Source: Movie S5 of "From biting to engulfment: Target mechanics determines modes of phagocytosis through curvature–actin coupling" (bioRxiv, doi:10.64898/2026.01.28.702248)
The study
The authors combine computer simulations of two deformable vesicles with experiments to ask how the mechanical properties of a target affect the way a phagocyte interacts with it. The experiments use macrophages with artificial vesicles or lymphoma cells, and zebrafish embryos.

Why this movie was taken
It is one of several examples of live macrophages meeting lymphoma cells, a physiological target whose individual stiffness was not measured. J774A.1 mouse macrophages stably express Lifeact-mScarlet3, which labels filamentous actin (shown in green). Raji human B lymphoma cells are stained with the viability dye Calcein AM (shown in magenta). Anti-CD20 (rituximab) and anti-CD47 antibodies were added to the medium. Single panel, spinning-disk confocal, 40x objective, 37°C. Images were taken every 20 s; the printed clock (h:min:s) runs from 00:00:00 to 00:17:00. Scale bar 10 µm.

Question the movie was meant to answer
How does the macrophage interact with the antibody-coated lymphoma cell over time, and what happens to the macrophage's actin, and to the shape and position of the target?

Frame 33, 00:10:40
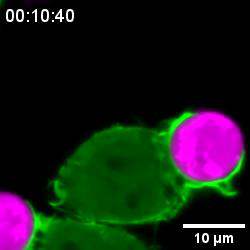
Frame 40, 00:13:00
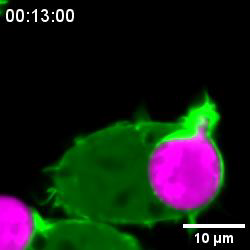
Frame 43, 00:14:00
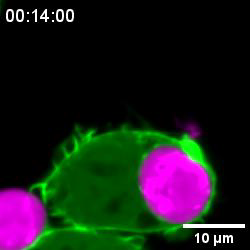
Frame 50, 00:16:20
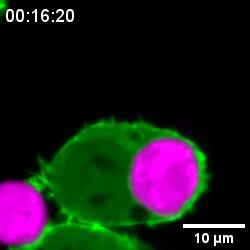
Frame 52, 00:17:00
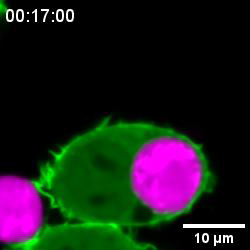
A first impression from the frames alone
A transient actin coat spreads from the closure plug around the new phagosome as the target deforms and then relaxes. Frames: about 100 s after apparent closure Lifeact extends from the shrunken plug along the outer face (15:00), nearly encircles the target (15:20), breaks up by 16:00 and is largely gone by 17:00. The Raji cell is flattened and blunt-cornered at 15:00-15:20 and rounder at the end. Established: phagosomal actin flashes are known. Inference: here the flash may be nucleated by leftover closure actin and travel as a wave that compresses a living target.

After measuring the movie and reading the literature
Swallowed lymphoma cell briefly wrapped in macrophage actin
In one filmed event, about a minute and a half after a macrophage appears to close over a lymphoma cell, a bright actin coat extends from the closing point around most of the swallowed cell and vanishes about a minute later; such 'actin flashes' are already known, and whether the coat squeezes the cell was not tested.

Three things could not be tested here: whether the phagosome is sealed, how the coat spreads in 3D, and whether it exerts force. Everything below is one lymphoma-cell engulfment in one optical plane.

A macrophage swallowing an antibody-coated lymphoma cell pinches the last neck of the target between 13:00 and 13:40, leaving a small fragment outside and a bright actin plug at the mouth. At 15:00 actin runs from the plug along the outer face; at 15:20 it also covers the deep lower-left face; at 15:40 about 89% of the rim exceeds twice the cytosol level; by 16:40 only 3% does. The first reader's sequence is right, with the peak one frame later. Cytosol, a neighbouring cell and target area stay steady, and the deep face, which has no cell cortex, more than doubles.

The wave reading is partly supported. The coat is contiguous with the plug, extends both ways and dims first near its origin. But one arm gains 11-13 µm in a single 20 s frame while the other moves at about 0.14 µm/s (inference). Multi-site or out-of-plane assembly fits as well, and PMC2920849 reports multiple sites developing into waves or ruffles.

The compression reading is weak. The target does not shrink. Its elongation was 1.16 at 14:00, before the coat, and rose again as the coat faded. Only 2 of 9 coated sectors flattened, and overall actin-curvature correlation is near chance. One site is suggestive: at 235-260 degrees curvature falls from about 0.8-1.0 to 0.2 only while the deep-face coat is there. I chose that site after looking, and a vacuole abuts it.

In the paper's GUV movie one internalised vesicle gains an actin rim (0.8 to 2.3 times the cell median) within 60 s, stays round and loses it. So a flash on an artificial target occurs too. The last vesicle swallowed there and a bitten fragment in movie 7 show no comparable shell by eye. The count is 1 of 3 other movies.

The source paper does not mention the coat in the passages read, and Fig. 7D jumps from 12 to 17 min, skipping it. The nearest paper opened, Vorselen et al. (PMC8585483), describes an F-actin shell with compression on soft antibody-coated beads after internalisation. What remains new is the lymphoma target and the contiguity with the closure plug, once. This is a clear new case of a known behaviour; plug seeding and denting need volumes, more events and acute inhibition just after closure.

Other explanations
1) Outer cortex counted as coat: excluded on the deep face, possible for part of the outer face; 0.03 for the whole effect. 2) Focus or gain change: cytosol, neighbour and target area steady; 0.03. 3) Phagosome not yet sealed, coat is a late cup: the calcein link is gone by f42 in this plane, but one plane cannot show sealing; 0.1. 4) Shape change not caused by the coat: aspect ratio 1.16 at f43 precedes it; the bottom corner begins by f45-46 and persists at f50 (1.97) after the deep-face coat is gone; 7 of 9 coated sectors did not flatten; a vacuole abuts the dented side before and after. Target rotation, confinement under the cell membrane, or the vacuole; 0.6. 5) Multi-site or out-of-plane assembly rather than a wave travelling from the plug: not separable in one plane at 20 s; about 50:50.

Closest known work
Nearest: PMC8585483 (Vorselen 2021; passages opened): macrophages eating soft IgG-coated gel beads; beads are compressed after complete internalisation and 'we sometimes observed the appearance of an F-actin shell around the target', suggested to contribute. Same: post-internalisation shell on a soft antibody-coated target. Different: bead, gradual near-spherical shrinkage; our target did not shrink. PMC2920849 (passages opened): Arp2/3-dependent 1-2 min flashes on Cryptococcus phagosomes, at multiple sites moving as 'waves or ruffles'; extremely rare on latex beads. Different: fungus, followed for 18 h, no closure plug in the passages read. PMC7744523 (passages opened): F-actin re-built around phagosomes after internalisation in Syk-KO cells; no target shape in the passages read. PMC12444860 (searched; no match for actin terms): PI3K pulses on neutrophil phagosomes. PMC12111861 (searched): actin-wave review, no relevant passage. Leads from memory, not found or opened: Poirier et al. 2020, J Cell Sci, F-actin flashes mechanically deform phagosome contents; Yam and Theriot 2004; Liebl and Griffiths 2009 (cited in the first two papers). What is left as new: the target type (lymphoma cell) and the in-plane contiguity with the closure plug, in one event.

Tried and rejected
Bulk compression: area varies about 3%, largest at coat onset. Global actin-shape coupling: at or within chance range; lagged correlations all within |0.15|. Coat flattens the target wherever it sits: 2 of 9 sectors only. Single-speed wave: arms differ about four-fold. Deformation in the GUV repeat: radius 33, 33, 32, 32, 32 px at f5-9 and 30 px by f12, a small drift, not a dent. Artefacts (gain, repeated frames, colour bleed): not supported. Target viability: calcein display 209-229 at f45-52 is near saturation and shows only no gross dye loss. Not run: rim measurement on the other GUVs, and a site-selection-corrected test of the dent.

